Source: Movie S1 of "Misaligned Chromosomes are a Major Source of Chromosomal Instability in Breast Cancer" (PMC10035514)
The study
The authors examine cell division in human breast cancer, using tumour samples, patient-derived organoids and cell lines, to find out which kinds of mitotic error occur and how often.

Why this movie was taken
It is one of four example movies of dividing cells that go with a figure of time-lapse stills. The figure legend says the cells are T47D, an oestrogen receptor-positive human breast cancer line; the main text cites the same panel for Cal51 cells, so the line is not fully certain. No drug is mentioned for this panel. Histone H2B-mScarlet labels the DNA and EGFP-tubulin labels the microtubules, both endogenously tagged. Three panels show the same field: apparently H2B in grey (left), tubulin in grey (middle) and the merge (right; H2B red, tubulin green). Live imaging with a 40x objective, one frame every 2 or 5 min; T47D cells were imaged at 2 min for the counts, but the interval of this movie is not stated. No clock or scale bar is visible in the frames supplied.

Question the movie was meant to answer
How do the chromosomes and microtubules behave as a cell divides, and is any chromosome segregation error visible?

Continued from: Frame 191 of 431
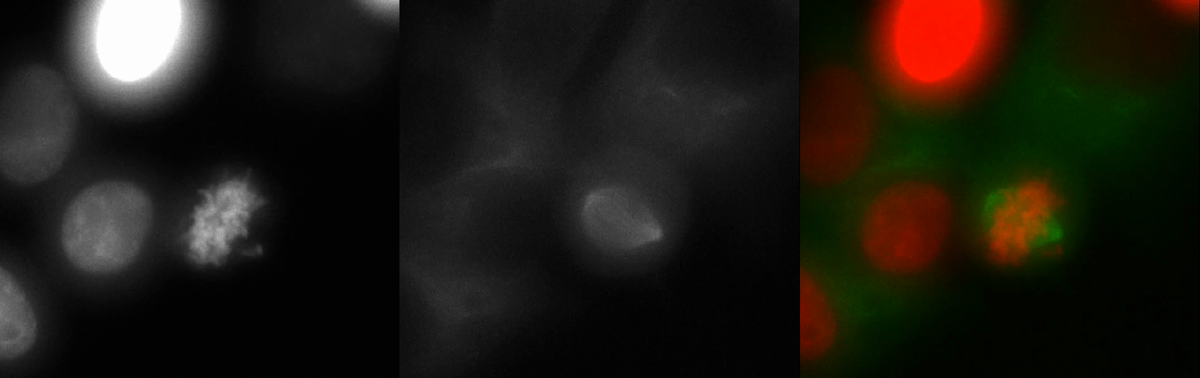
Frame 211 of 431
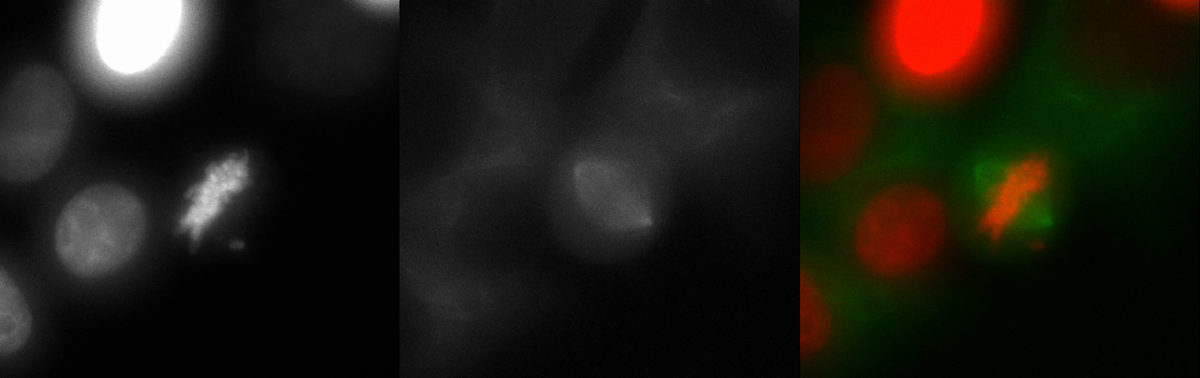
The cell has nearly completed metaphase alignment, but one chromosome is still off the plate. In two steps, the thick, ragged H2B mass narrowed into a dense bar across the spindle, with a few arms still splaying from its lower end. Balanced pulling on sister kinetochores, with chromokinesins and Kif18A probably limiting their excursions, would tighten the plate this way. The plate turning more edge-on could add to the thinning.

The spindle has tapered to two clearer poles and lengthened slightly, which fits focused microtubule ends but also less tilt.

The unaligned H2B piece has changed from a curved rod to a compact blob, still level with the pole farther from the interphase neighbour but to one side of the spindle. It probably has unattached or mono-oriented kinetochores, which would sustain Mad2-dependent checkpoint signalling and delay anaphase, though a chromosome fragment is possible. The plate remains single, so this is a chromosome that has so far failed to align, not yet a segregation error.

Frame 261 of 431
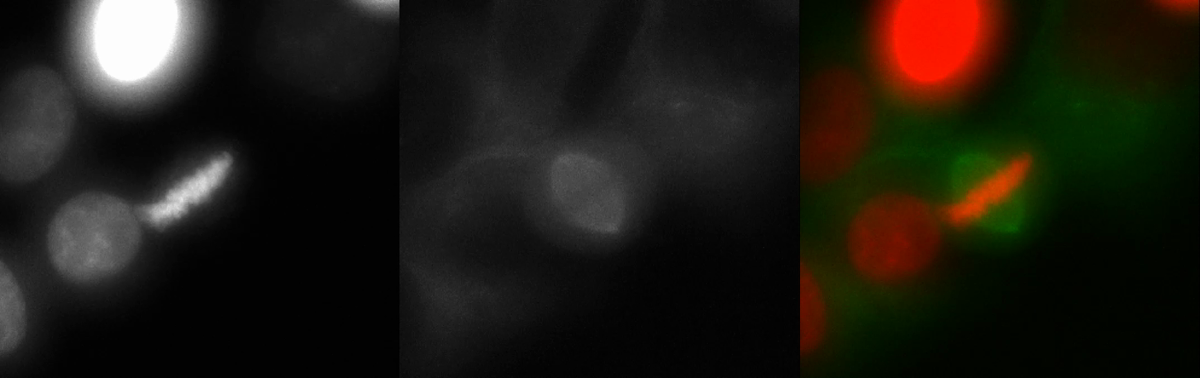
The cell has reached metaphase: its last unaligned chromosome has congressed and the plate has tightened. The outlying H2B piece first lay as a short rod just off the plate's edge, then joined it by the next time point. That swift inward movement, made once the piece pointed toward the plate, favours a whole chromosome with working kinetochores over an acentric fragment; this was late congression. It was probably captured by microtubules from the opposite pole. CENP-E may have helped it start, since recent work in human cells favours a role for this motor in stabilising end-on attachments at polar chromosomes rather than in carrying them to the plate (PMC12540835).

Over the following time points, the knobby plate narrowed into a thin, nearly straight bar midway between the poles, as expected once sister kinetochores are bi-oriented and their oscillations damped, though a more edge-on view could contribute. The spindle rocked one way and then partly back, carrying the plate with it, probably through cortical dynein pulling on astral microtubules.

The plate is still single, so anaphase has not visibly begun. The checkpoint is probably close to satisfied, but alignment cannot exclude merotelic attachments.

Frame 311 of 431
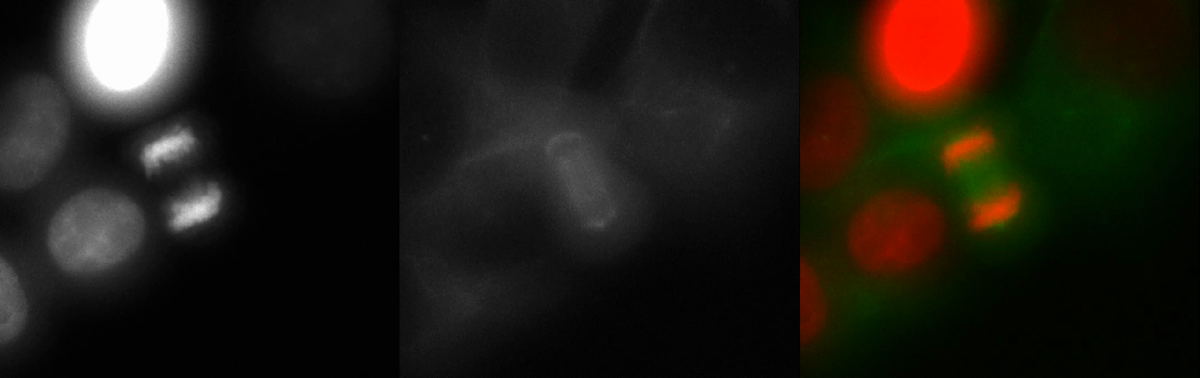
The cell has entered anaphase and split its chromosomes into two sets. After a few more time points of metaphase with the spindle still turning, the H2B plate abruptly broadened into a loose oval while the spindle kept both poles and similar length. That fits sisters just coming apart better than a plate tilting. Checkpoint silencing, APC/C-Cdc20 and separase cleavage of cohesin would trigger this.

One time point later, two curved chromatin sets faced opposite poles, with faint strands and arms between them. By the next, each set was a compact bar and the gap was clear. The strands were therefore probably trailing arms or slowly separating sisters rather than a lasting bridge, although a brief lag is possible. A short tail on the upper set still points inward.

The spindle has lengthened into a column with tubulin between the sets, consistent with anaphase B, where PRC1 and kinesins organise overlapping microtubules. No persistent segregation error is visible, though a faint or out-of-focus fragment could be missed. No cleavage furrow is evident yet.

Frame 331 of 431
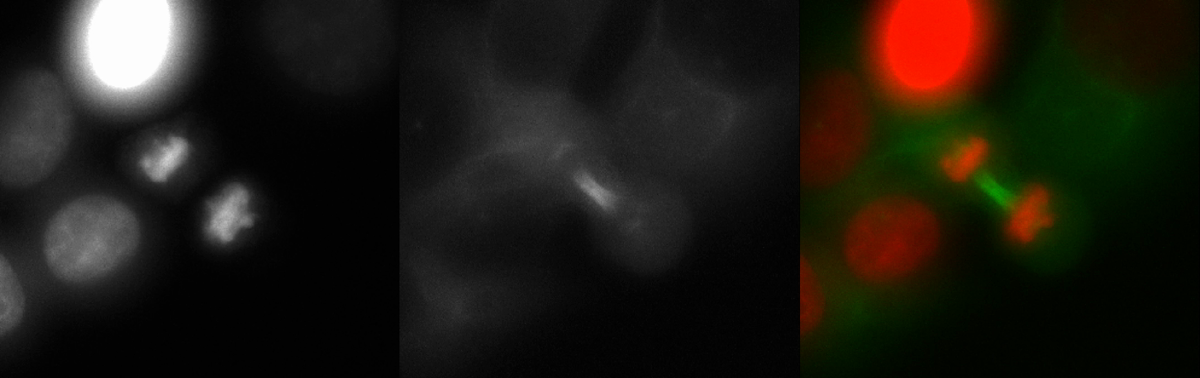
The cell has moved through late anaphase into telophase and is very probably cleaving. In the first time point, the broad tubulin column between the chromatin sets narrowed into a few bright bundles; by the next, these had gathered into a short, dense rod. An actomyosin ring, positioned by centralspindlin and Ect2-RhoA signalling, probably squeezes the midzone while PRC1 and KIF4A keep its antiparallel microtubules bundled. The membrane is unlabelled, but the rounded tubulin outline of the daughter farther from the saturated nucleus fits ingression. Tubulin at the poles has faded as the midzone brightens.

The chromatin sets moved farther apart, mostly in the first step, probably through continued anaphase B. The inward tail has been drawn in, supporting a trailing arm, and no H2B bridge or lagging piece is visible between the sets. Both are now lumpier, and a finger on the outer side of one points away from the midzone, so it is probably a splayed arm. Their different outlines may reflect tilt and do not show unequal segregation.

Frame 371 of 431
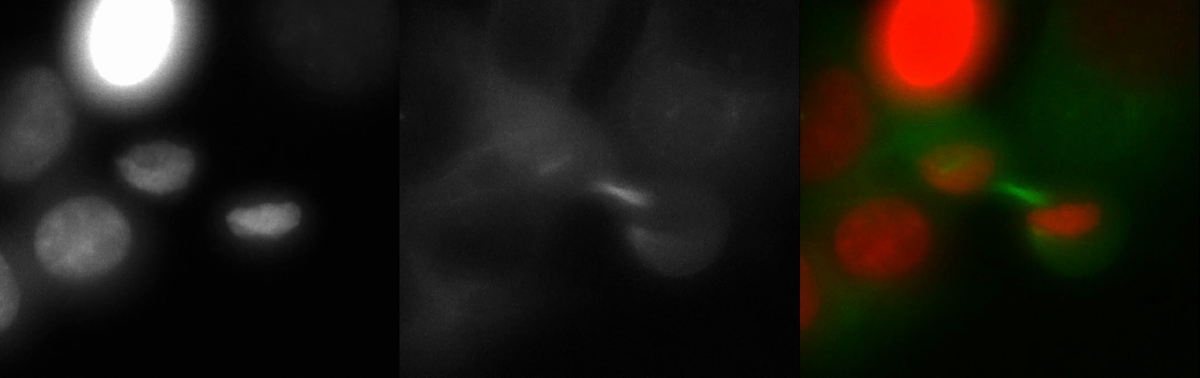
The two daughters are rebuilding nuclei in telophase while a narrow microtubule bridge still joins them. Their H2B masses lose knobby edges and dim as they spread, most clearly in the daughter nearer the saturated nucleus. PP2A-led removal of Cdk1 phosphates probably loosens the chromatin while membranes and BAF wrap each set as one nucleus; the envelope is unlabelled. The outward finger was drawn in by the first step, supporting a splayed arm.

Midzone tubulin has thinned into a tapered rod, as expected when the furrow compacts it into a midbody, and the rounded outline beyond it strengthens the case for cleavage. The bridge is unbroken, so abscission is not seen. It swings as the daughters part and the farther nucleus turns nearly in line with it, perhaps through cell respreading and cortical or microtubule forces. Short tubulin streaks beside or over each nucleus are probably centrosomal or leftover spindle microtubules.

No chromatin bridge or micronucleus is visible. The nuclei's unequal profiles probably reflect face-on versus edge-on views, but H2B cannot rule out small chromosome-number errors.

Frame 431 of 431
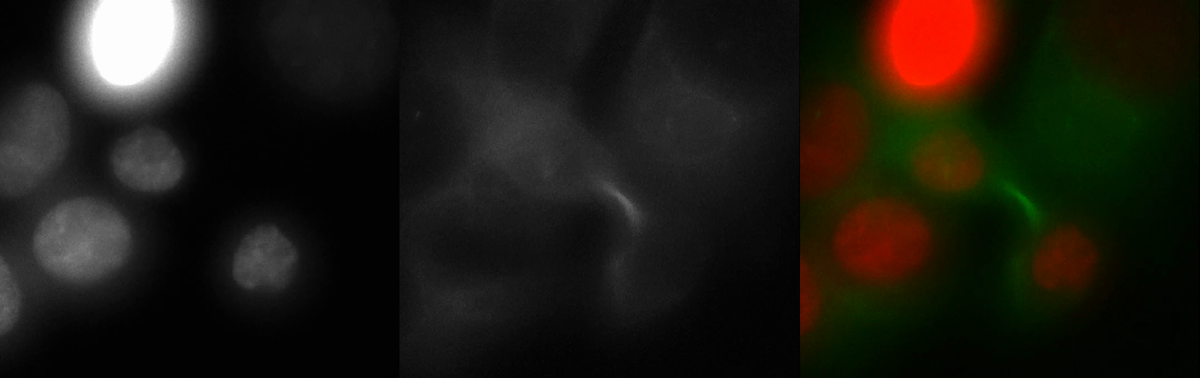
The daughters are re-forming rounded, interphase-like nuclei, still joined by a microtubule bridge. The nucleus farther from the saturated one opens first, from a bar into a lobed disc; its sister loses its indentation a time point or so later. Both dim as their H2B spreads, consistent with decondensation and probably with import-driven swelling, although turning face-on adds to the change in the farther one. Their now similar profiles support viewing angle as the cause of the earlier mismatch. The farther nucleus's scalloped edge probably reflects incomplete smoothing.

The bridge thins and bends as the farther nucleus moves away, while that daughter's rounded tubulin outline fades, probably because the cell is flattening and respreading. The streaks near the nuclei also fade, fitting disassembly of leftover spindle microtubules. ESCRT-III would normally complete abscission, but no cut is visible.

The movie ends with late congression but two single nuclei and no visible lagging chromosome, lasting chromatin bridge or micronucleus. The division therefore looks error-free at this resolution, though whole-chromosome missegregation cannot be excluded without chromosome counts.

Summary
One breast cancer cell divided bipolarly into two daughters. Each image is held for ten frames, so the movie contains 44 time points; the interval between them is not stated. Through frame 30, the cell's H2B-labelled chromatin lay in a nucleus that excluded tubulin, beside one tubulin focus. At frame 31 tubulin filled the nuclear area, so the envelope was probably breaking down; by frame 41 the chromosomes had condensed, and by 51 they had left the nuclear outline and curved around an aster. Through frame 91 the cell rearranged them in prometaphase. They closed into a rosette (121–140), and at frame 141 the spindle was clearly bipolar. Microtubules then aligned the chromosomes, probably through kinetochore capture and motors. One piece was still off the plate at frame 221 and had joined it by 231.

At frame 291 the plate loosened as sisters began to part, presumably after checkpoint silencing and cohesin cleavage, and by frame 311 two compact sets had separated. Envelope permeability to anaphase onset thus took about 26 intervals, or roughly 52 min at 2 min per interval and 130 min at 5 min. By frame 331 the midzone microtubules had bundled, and by frame 431 two rounded nuclei had re-formed, still joined by a microtubule bridge.

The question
The movie answers the behavioural part clearly: chromosomes condense (41), encircle the young spindle (51–140), congress on a bipolar spindle (141–261), separate (291–311) and enter two nuclei as microtubules compact into a bridge (331–431). It answers the error part only partly. One piece aligned late (off the plate until 221) but reached it before anaphase, so it is not a segregation error. Brief strands between the separating sets had cleared by the next time point, and no persistent lagging chromosome, chromatin bridge or micronucleus is visible, whereas the companion movie of a lagging chromosome shows separate chromatin between the sets and beside a daughter nucleus. Just after separation the two sets' H2B signals agree within about 20%, far too coarse to count chromosomes. Small or out-of-focus pieces, and unequal chromosome numbers, could be missed, and one cell says nothing about error frequency.

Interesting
1. The last chromosome waits beside one pole (181–201), turning with the spindle, and then to its side (211–221) before aligning. It was probably mono-oriented, with the checkpoint waiting for it: anaphase followed about six intervals after it joined. I am moderately confident. Test: image labelled kinetochores and Mad2, inhibit CENP-E, and, in other cells, inhibit Mps1 before alignment to see whether such chromosomes missegregate.

2. Only one aster is resolved at envelope breakdown, and two clear poles appear only at frame 141, whereas in the companion chromosome-bridge movie two foci are already apart before breakdown. Centrosomes may separate late here; in tumour cell lines they often do, and this route is linked to rosettes and more lagging chromosomes (PMC9101661). But the face-on rosette suggests a spindle seen end-on, and a second pole could have been hidden. Confidence is low. Test: image centrin or γ-tubulin in z-stacks and relate separation timing to congression and lagging.

3. Two interphase nuclei are saturated in H2B, at least three to five times brighter as displayed than the two central nuclei, and saturated neighbours also appear in some companion movies. This is unexpected for an endogenous tag: two tagged alleles instead of one, or G2 instead of G1 DNA content, would each give only about twofold. Higher ploidy, off-target integration or dying cells could explain it; I am sure of the difference but not the cause. Test: sort by brightness, then measure DNA content, genotype the alleles and stain for apoptosis.

